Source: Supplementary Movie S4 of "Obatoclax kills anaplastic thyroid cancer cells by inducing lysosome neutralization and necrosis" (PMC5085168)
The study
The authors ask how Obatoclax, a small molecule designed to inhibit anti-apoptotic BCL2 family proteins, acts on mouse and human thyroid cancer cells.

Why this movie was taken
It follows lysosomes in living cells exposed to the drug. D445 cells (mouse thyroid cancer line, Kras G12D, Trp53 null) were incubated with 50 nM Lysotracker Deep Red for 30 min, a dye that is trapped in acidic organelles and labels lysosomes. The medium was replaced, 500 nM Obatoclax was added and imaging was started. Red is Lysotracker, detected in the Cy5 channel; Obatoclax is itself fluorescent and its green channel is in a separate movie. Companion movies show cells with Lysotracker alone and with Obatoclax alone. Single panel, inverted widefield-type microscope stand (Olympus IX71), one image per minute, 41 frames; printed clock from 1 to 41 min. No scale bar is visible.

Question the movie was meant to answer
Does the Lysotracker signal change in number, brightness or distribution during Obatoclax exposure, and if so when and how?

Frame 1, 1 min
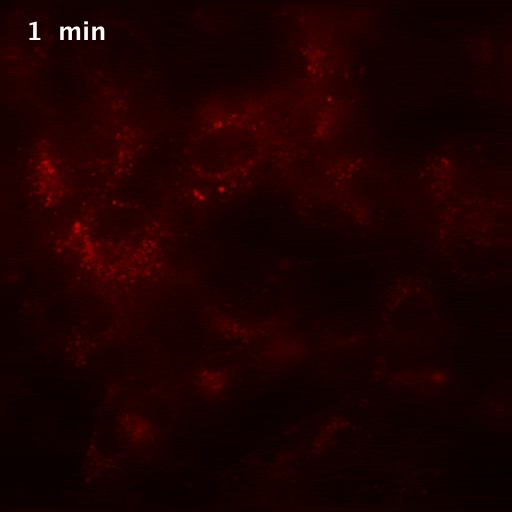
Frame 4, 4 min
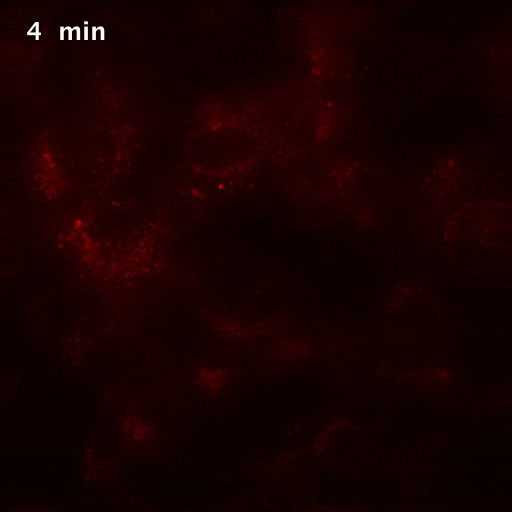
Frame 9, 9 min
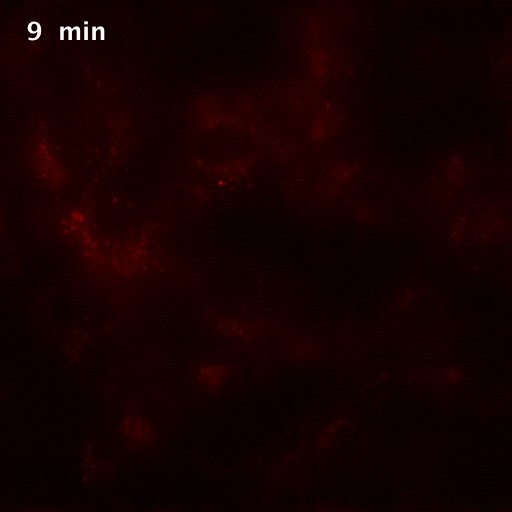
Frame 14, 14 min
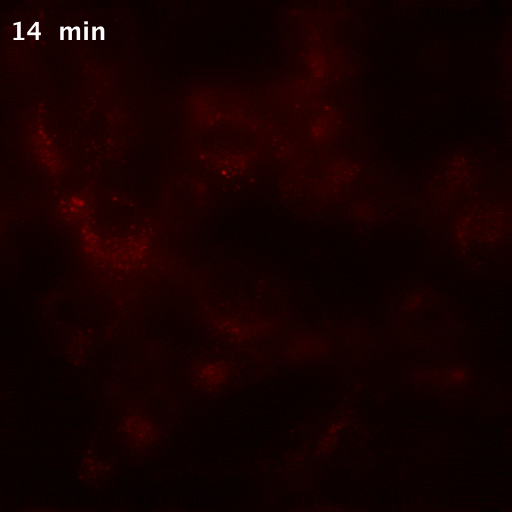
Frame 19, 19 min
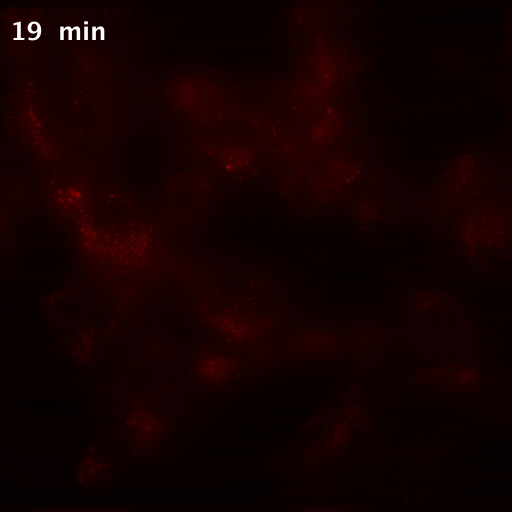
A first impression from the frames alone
Lysosomes give up Lysotracker gradually under Obatoclax while the organelles stay in place. The frames show discrete perinuclear puncta fading over tens of minutes to a grainy haze. The arc keeps its place beside the nucleus, and no abrupt release floods the cytosol or nucleus. The earlier notes record that Lysotracker alone is nearly stable and that Obatoclax stays in this same arc at its starting brightness. Lysotracker needs a proton gradient to stay trapped (established). Inference: a slow pH rise or displacement by a competing weak base, in organelles that persist and keep the drug. This is a lysosomal action of a compound designed against BCL2 proteins, which is its main interest. Quenching or energy transfer between drug and dye could give the same fading.

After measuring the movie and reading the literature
Known: a cancer drug drains lysosomes' acid-trapped dye
In one filmed field of mouse thyroid cancer cells given the drug Obatoclax, lysosomes lost an acid-trapped dye over about 40 minutes with no sudden burst of release, which is the result the movie was published to show.

Three tests that would settle the cause could not be run: lysosomal pH in these cells, a vehicle control that contracts equally, and this dye mixed with the drug in vitro. What follows is one field of cells with drug and one without.

The fading itself is real. Lysotracker puncta lose more than half their contrast in 33 of 35 tiles by 40-41 min, against 11 of 75 tiles in the dye-only control. Over the field, half is gone at 15 min and countable spots go from 337 to 10. Timing is uneven: ten regions reach half between 6 and 28 min. Red over the one nucleus measured falls throughout, so no burst is seen.

Defocus is not enough. Red drops more than Obatoclax green in the same place in 34 of 35 tiles at 8-9 min and 33 of 35 at the end. Bleaching adds something, because control tile means also fall to 0.81, but control puncta hold.

Several measurements went against the first reading. Mean red is halved in only 23 of 35 tiles. Obatoclax keeps 90% of its brightness in 26 of 35 tiles at 19-20 min but in only 13 at the end. Its own puncta fall below half in 19 of 35. Covered area shrinks from 0.82 to 0.49, so the organelles travel with contracting cells, and single ones cannot be seen in red after about 32 min. Intact organelles that keep the drug are therefore not shown by these movies; that rests on LAMP2, dextran and bafilomycin data in the paper.

Loss of lysosomal acidity remains the best explanation, inferred from other assays. The source paper states it for these very movies, shows the 30-min endpoint in three lines, adds acridine orange, argues against rupture and BCL2 targeting, and shows another lysosome-targeting drug doing the same. An independent 2016 study of ovarian cells imaged each minute with a pH-responsive dye, saw the fall within 15 min, estimated a rise of 0.5-1 unit and found no quenching of its dye. Displacement by a competing base is not excluded; loss did not follow local drug level, a weak test.

What is left is small. Green puncta fade later than red in 9 of 10 regions and together in 1, which might mean that drug leaves neutralized lysosomes, but contraction would look the same. Confocal stacks with a pH-insensitive lysosomal marker would decide. The finding is the paper's stated result and scores low.

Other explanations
1. Rounding and defocus. For: covered area shrinks 0.82 -> 0.49; green puncta below half in 19/35 tiles. Against: red falls more than green in 34/35 tiles at 8-9 min, when green mean is 0.96 and red 0.77; a compact green spot is still sharp at frame 41. Sole cause 5%; contributes late, likely.
2. Bleaching. For: control tile means drop to 0.81, so it may explain part of the mean fall. Against: control punctum contrast holds (median 0.98). Equal exposure is not verified. Main cause 5%.
3. Competition by a second weak base with little pH change. For: Obatoclax is a weak base in the same organelles. Against: loss did not follow local green (rho 0.03 and -0.04, n = 35; weak test); drug still enters after bafilomycin. 10%.
4. Quenching or energy transfer. For: drug and dye sit together at first (DoG r 0.51). Against: drug emits near 570 nm with a tail to 700 nm, so draining a far-red dye is unlikely (inference); another dye was not quenched. Untested for this dye. 3%.
5. Gross rupture. Against: no burst seen; dextran kept at 3 h. One frame a minute could miss a fast flash in single organelles. Under 3%. A small leak of protons or dye is not excluded.

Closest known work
PMC5085168 (source, opened): same movie, same conclusion; lacks a kinetics curve. PMC4780728 (opened): nearest independent paper; drug accumulates in and alkalinizes lysosomes of ovarian cancer cells, imaged each minute, second dye and quench test; differs in cell type, dye and dose (120 nM). PMC4924745 (opened): drug trapped in lysosomes of esophageal cells, 3 h, alkalinization postulated. PMC8843317 (opened): Lysotracker Red lowered after 24 h in lung cells. PMC9862601 (search abstract only): effects on adhesion and morphology in melanoma cells. Left as new: only the time course numbers for one field and the later fading of green puncta, which is not separated from blur.

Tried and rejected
Blur model: lowers punctum contrast but leaves mean red unchanged. Drug-level dependence: none at 8-9 min; at 19-20 min loss followed initial red (rho -0.51, p 0.002), which regression to the mean could give. Sudden release: none seen in one nucleus. Bleed-through by late red-green regression: uninformative, r2 same at start and end. HF/LF index and relative-threshold spot counts discarded as noise-driven. Tracked brightest-point box jumped between clusters, so fixed boxes are used; cells move through these. Repeats or splices: none among sampled frame pairs. A check stopped on a script error, rerun as a check.

